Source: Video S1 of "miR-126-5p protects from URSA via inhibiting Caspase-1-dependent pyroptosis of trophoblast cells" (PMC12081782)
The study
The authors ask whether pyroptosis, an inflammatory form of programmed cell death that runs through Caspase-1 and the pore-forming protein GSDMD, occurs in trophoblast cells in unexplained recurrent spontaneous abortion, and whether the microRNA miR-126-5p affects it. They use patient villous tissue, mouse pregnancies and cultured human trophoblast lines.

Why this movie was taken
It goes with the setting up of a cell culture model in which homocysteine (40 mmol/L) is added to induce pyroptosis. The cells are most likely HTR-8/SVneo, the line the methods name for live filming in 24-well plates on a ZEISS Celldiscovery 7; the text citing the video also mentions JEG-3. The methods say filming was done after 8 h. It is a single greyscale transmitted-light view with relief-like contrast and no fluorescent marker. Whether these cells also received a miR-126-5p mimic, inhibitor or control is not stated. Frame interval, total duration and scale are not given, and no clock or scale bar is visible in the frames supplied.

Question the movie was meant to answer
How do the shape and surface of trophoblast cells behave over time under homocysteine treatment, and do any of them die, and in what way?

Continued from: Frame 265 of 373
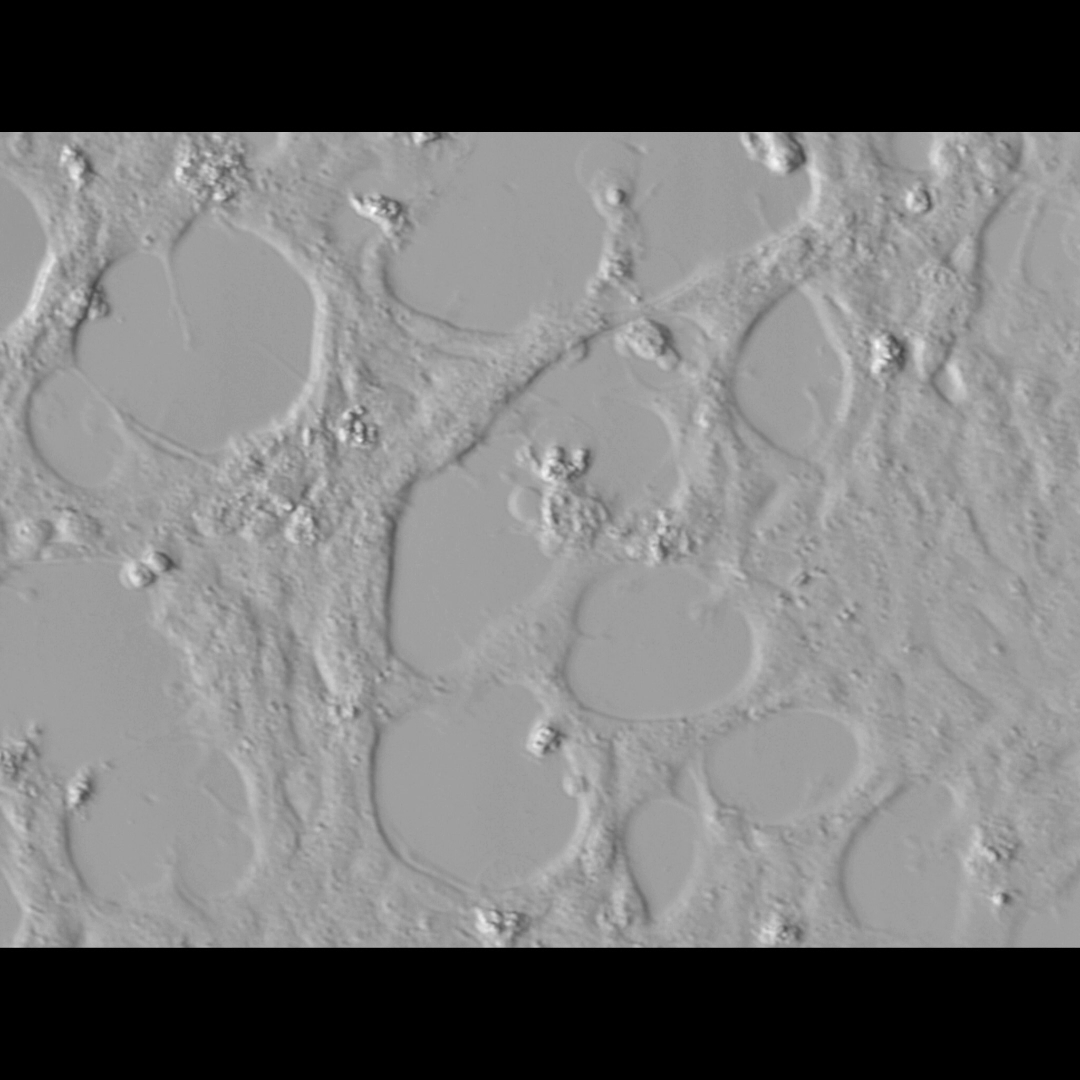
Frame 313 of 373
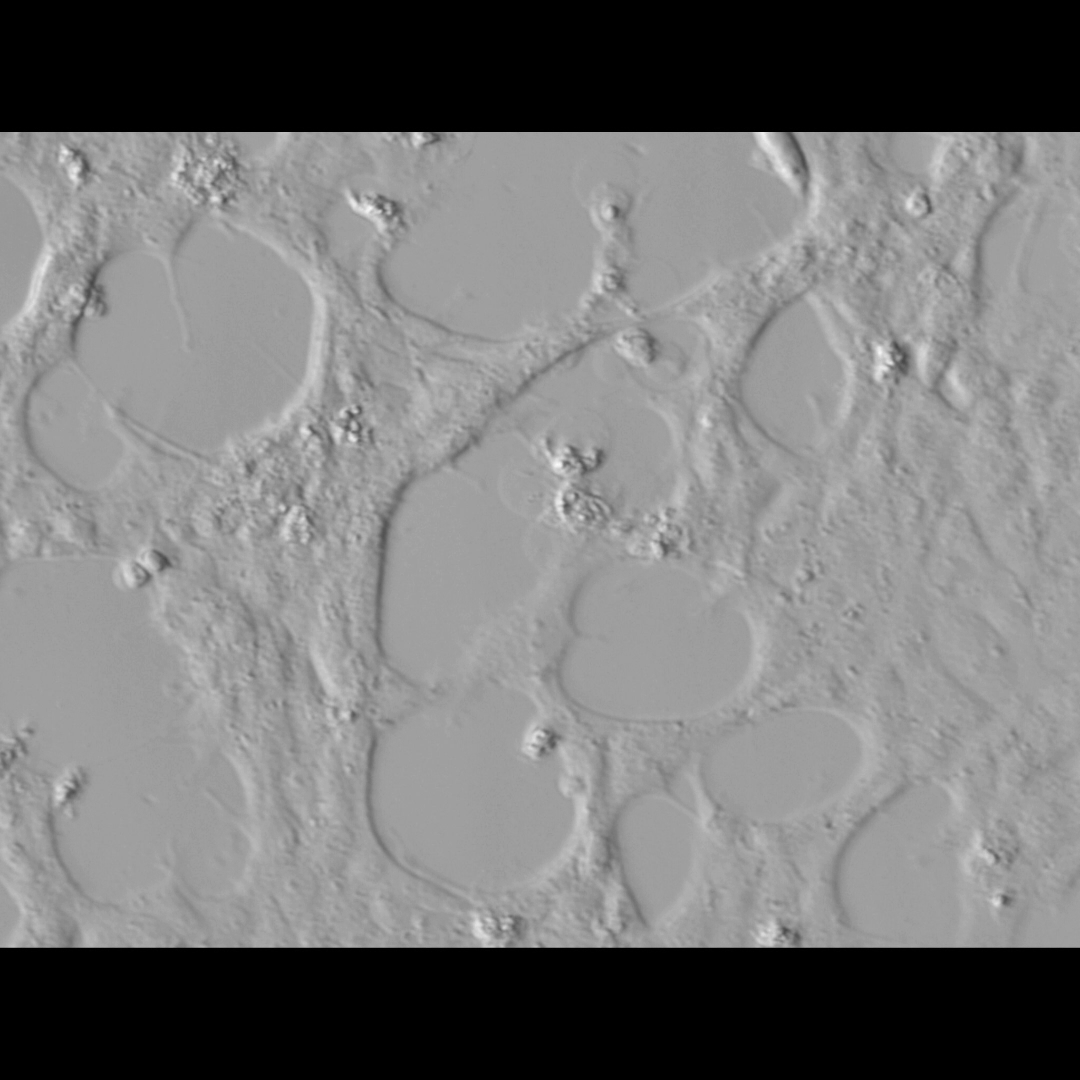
Two more trophoblasts go through contraction followed by ballooning, which makes lytic death the best reading for both. In the central space, the recoiled cell's first balloon enlarges and fades, and a second swells below it early on, while the cell body condenses into a granular remnant. The faint envelope around the adjoining cluster was there before this cell ballooned and belongs to the older remnant. The cell between the upper and central spaces loses its lumpy blebs, and smooth, faint balloons spread from both its ends, leaving a compact oval body that is probably mostly nucleus.

Expansion is quick at first, then slows. Water is probably lifting membrane off a failing cortex until the gradients run down, and the fading suggests diluted or leaking cytoplasm. GSDMD pores could do this, but so could secondary necrosis after apoptosis.

Contraction alone still does not commit a cell: the thick body at the right of the upper space stretches into a smooth spindle along the margin. The surrounding sheet stays attached.

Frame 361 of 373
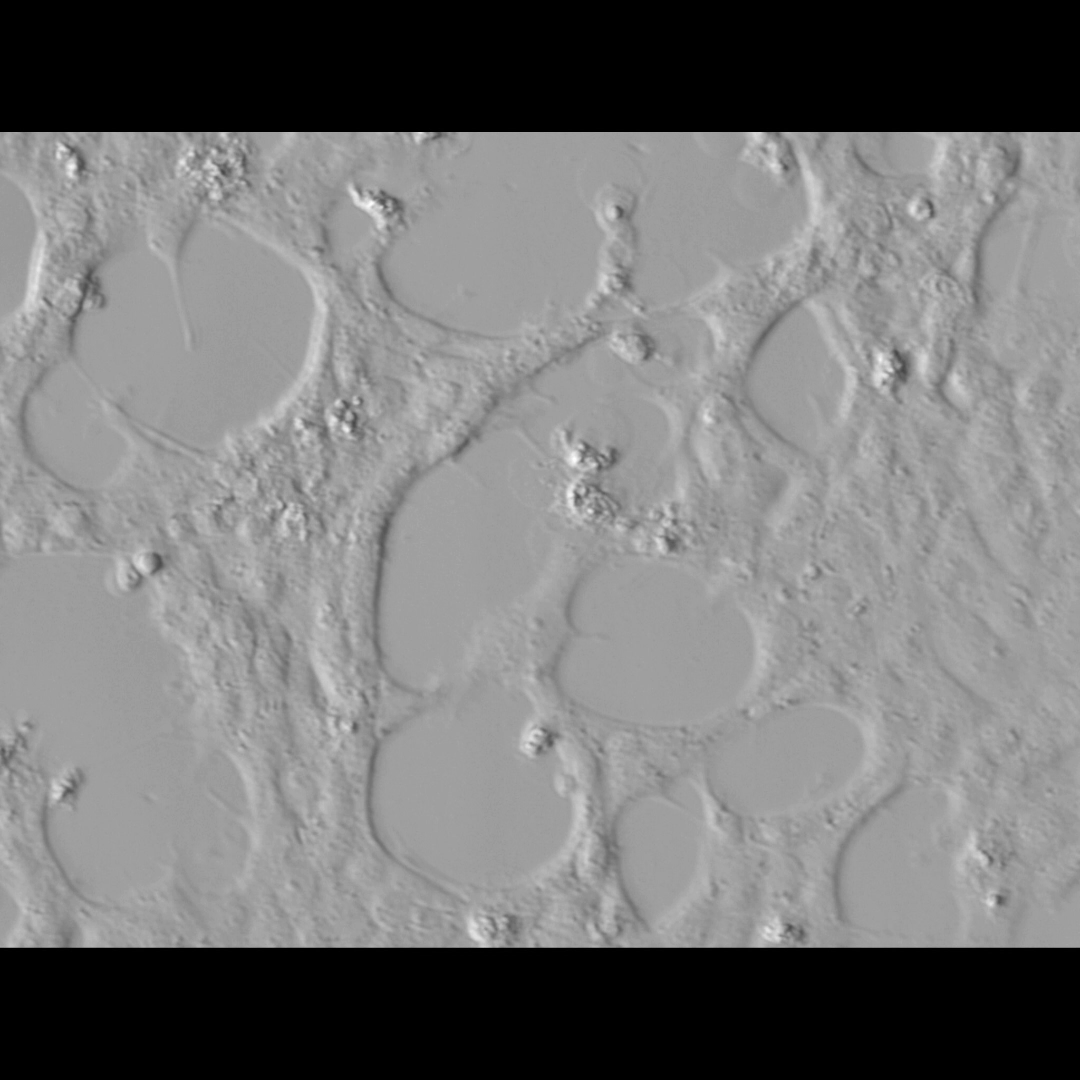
A further trophoblast enters the contraction-then-ballooning sequence, and quickly. The smooth spindle at the right of the upper space collapses early in the interval into a lumpy, blebbing body with a smooth lobe already at its tip. The lobe soon swells into a faint balloon, a second appears beside it, and enlargement then slows. Its re-spreading was therefore only a temporary recovery, as in the cell between the upper and central spaces. In both, adhesion and cortical tension probably fluctuated before the membrane failed.

That earlier cell shows no clear rupture. The balloon at one end holds its outline, while the one at the other end fades around mid-interval as granules and a thin tail become visible inside it, yet a very faint rounded outline remains. Its contents have probably thinned or leaked while much of the envelope stays in place. The central cell's balloons likewise persist faintly around its granular remnant, with small particles inside.

The repeated sequence is compatible with GSDMD-driven lysis but cannot exclude secondary necrosis after apoptosis. Most of the surrounding sheet remains attached, so death is still asynchronous.

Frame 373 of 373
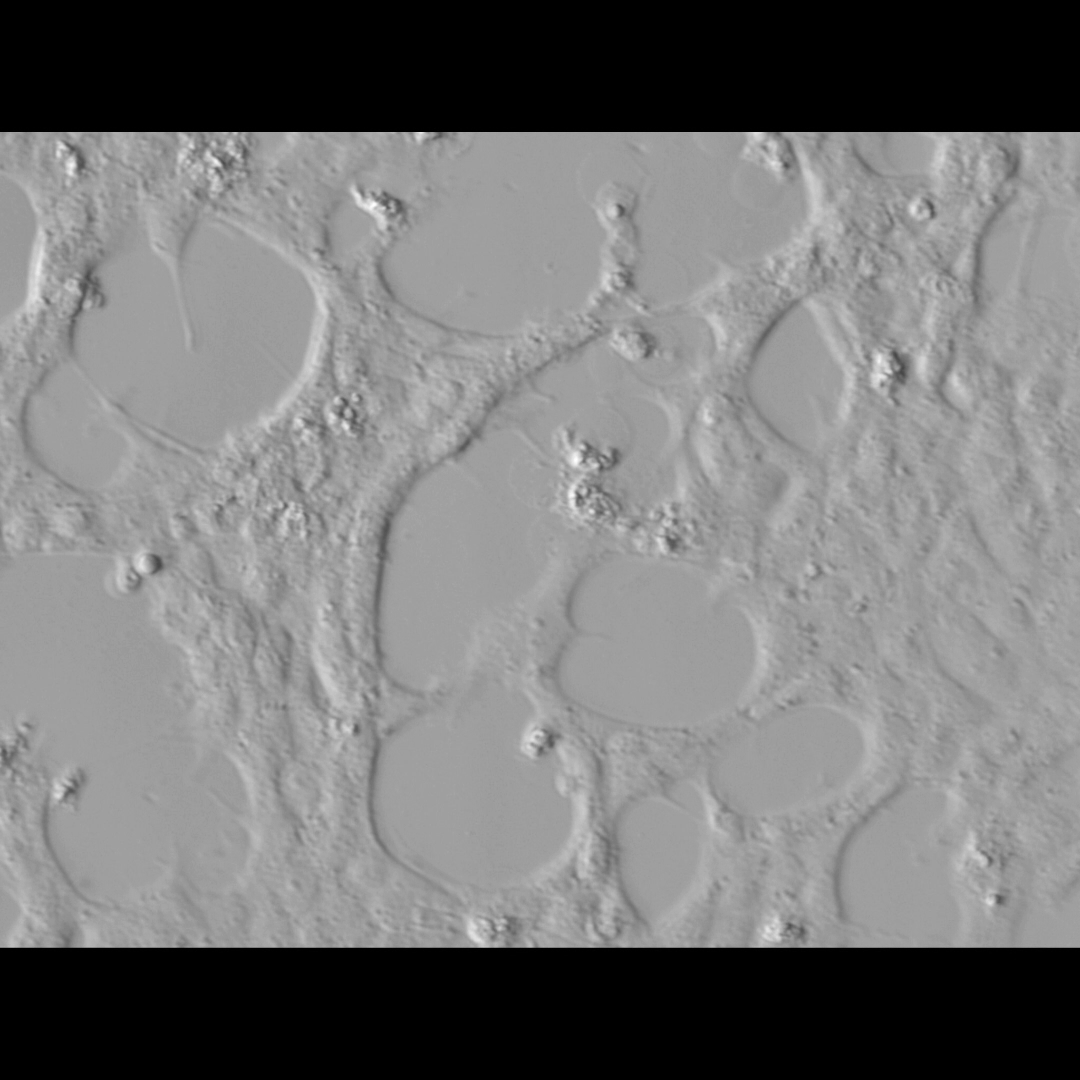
The trophoblasts do not visibly change state over this short final interval: no cell newly contracts, divides or ruptures, and the sheet's margins hold. The latest dying cell, at the right of the upper space, remains a lumpy body with a faint balloon, so its lysis is not seen to finish. The balloons of the central cell, of the cell between the upper and central spaces and of the upper-space cell also persist, suggesting that swelling has largely stalled, probably because the membrane is already leaky and little osmotic gradient remains to drive it.

Across the movie, death is scattered and unsynchronised. Four cells contract or round, two of them after re-spreading, and then form balloons; a fifth, in the pair beside the left-hand space, grows a small smooth cap. Meanwhile three cells apparently divide and their daughters re-adhere. The death sequence favours lysis and is compatible with GSDMD pores, but secondary necrosis after apoptosis would look similar. Distinguishing them would need a membrane-integrity dye with Caspase-1 or GSDMD readouts, and attributing the deaths to homocysteine would need an untreated control.

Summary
Trophoblasts in this sheet stay flat by balancing adhesion against actomyosin tension, and a cell that loses that balance contracts. When the membrane also fails, water probably enters and lifts it into balloons. Times are frame numbers because no interval is given; each image is held for six frames, so events are timed only to within six frames.

At frame 1 the sheet is mostly attached, with gaps, granular clusters and at least one faint envelope, so some cells had probably already lysed. Several rounded cells re-flatten by frame 49. Three cells apparently divide, by frames 19, 97 and 217 to 223, and their daughters re-adhere; a fourth, at the upper-right edge, may divide near 193.

Four cells contract or round and then balloon. One in the upper space rounds by 169 and balloons by 181. The cell bridging the central space detaches by 217, balloons by 265 and leaves a granular remnant by 313. The cell between the upper and central spaces contracts by 181, re-spreads by 223, rounds again by 265 and balloons from about 271. A cell at the right of the upper space contracts by 259, re-spreads by 295, collapses by 325 and balloons by 331. A fifth, in the pair beside the left-hand space, turns lumpy by 145 and slowly grows a small smooth cap. Most of the sheet remains attached at frame 373.

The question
The movie answers partly. It shows clearly that cell shape fluctuates and that a minority die asynchronously: four cells contract or round and then form smooth, faint balloons, while others keep dividing. Ballooning, loss of optical density and fading contents favour lytic death, and the shapes are compatible with pyroptosis.

The movie cannot establish pyroptosis. Contraction or rounding comes first, so secondary necrosis after apoptosis remains possible, and it can itself run through a GSDMD-like pore (PMC5752838). Ballooning is not diagnostic either: pyroptotic macrophages can balloon (PMC9754625), yet other work found little swelling in pyroptosis (PMC5752838). Caspase-1, GSDMD and membrane permeability are not reported. Without an untreated control the deaths, some of which precede the movie, cannot be attributed to homocysteine, and the unknown miR-126-5p status prevents any conclusion about it.

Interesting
1. Two cells contract, re-spread into smooth spindles, then contract again and balloon. Early injury may be reversible, perhaps through membrane repair, which can remove GSDMD pores when the stimulus is brief (PMC12501301), or the first contraction may be unrelated to death. I am confident of the shapes, less so of the cause. Filming a permeability dye with calcium and Caspase-1 reporters, with ESCRT-III repair blocked in some wells, would test this.

2. All the ballooning cells bridge or border gaps. Weak adhesion or high tension might sensitise them, though balloons are easier to see over bare dish; the envelope on the knobbly cluster became visible only once it lay there. With so few cells this is a tentative pattern. Comparing death rates at edges and in the interior using a dye, with and without myosin inhibition or on patterned adhesive islands, would separate these explanations.

3. No balloon is clearly seen to rupture. The envelope on the upper-space cluster lasts from frame 1 to 373, and the newer balloons fade but keep an outline to the end. Swelling and rupture may be separate steps: macrophages lacking NINJ1, or given glycine, keep a ballooned shape (PMC9754625). A leaky membrane could also leave an outline, so confidence is good for persistence and low for mechanism. Imaging a membrane dye while measuring LDH release, with and without NINJ1, would test it.

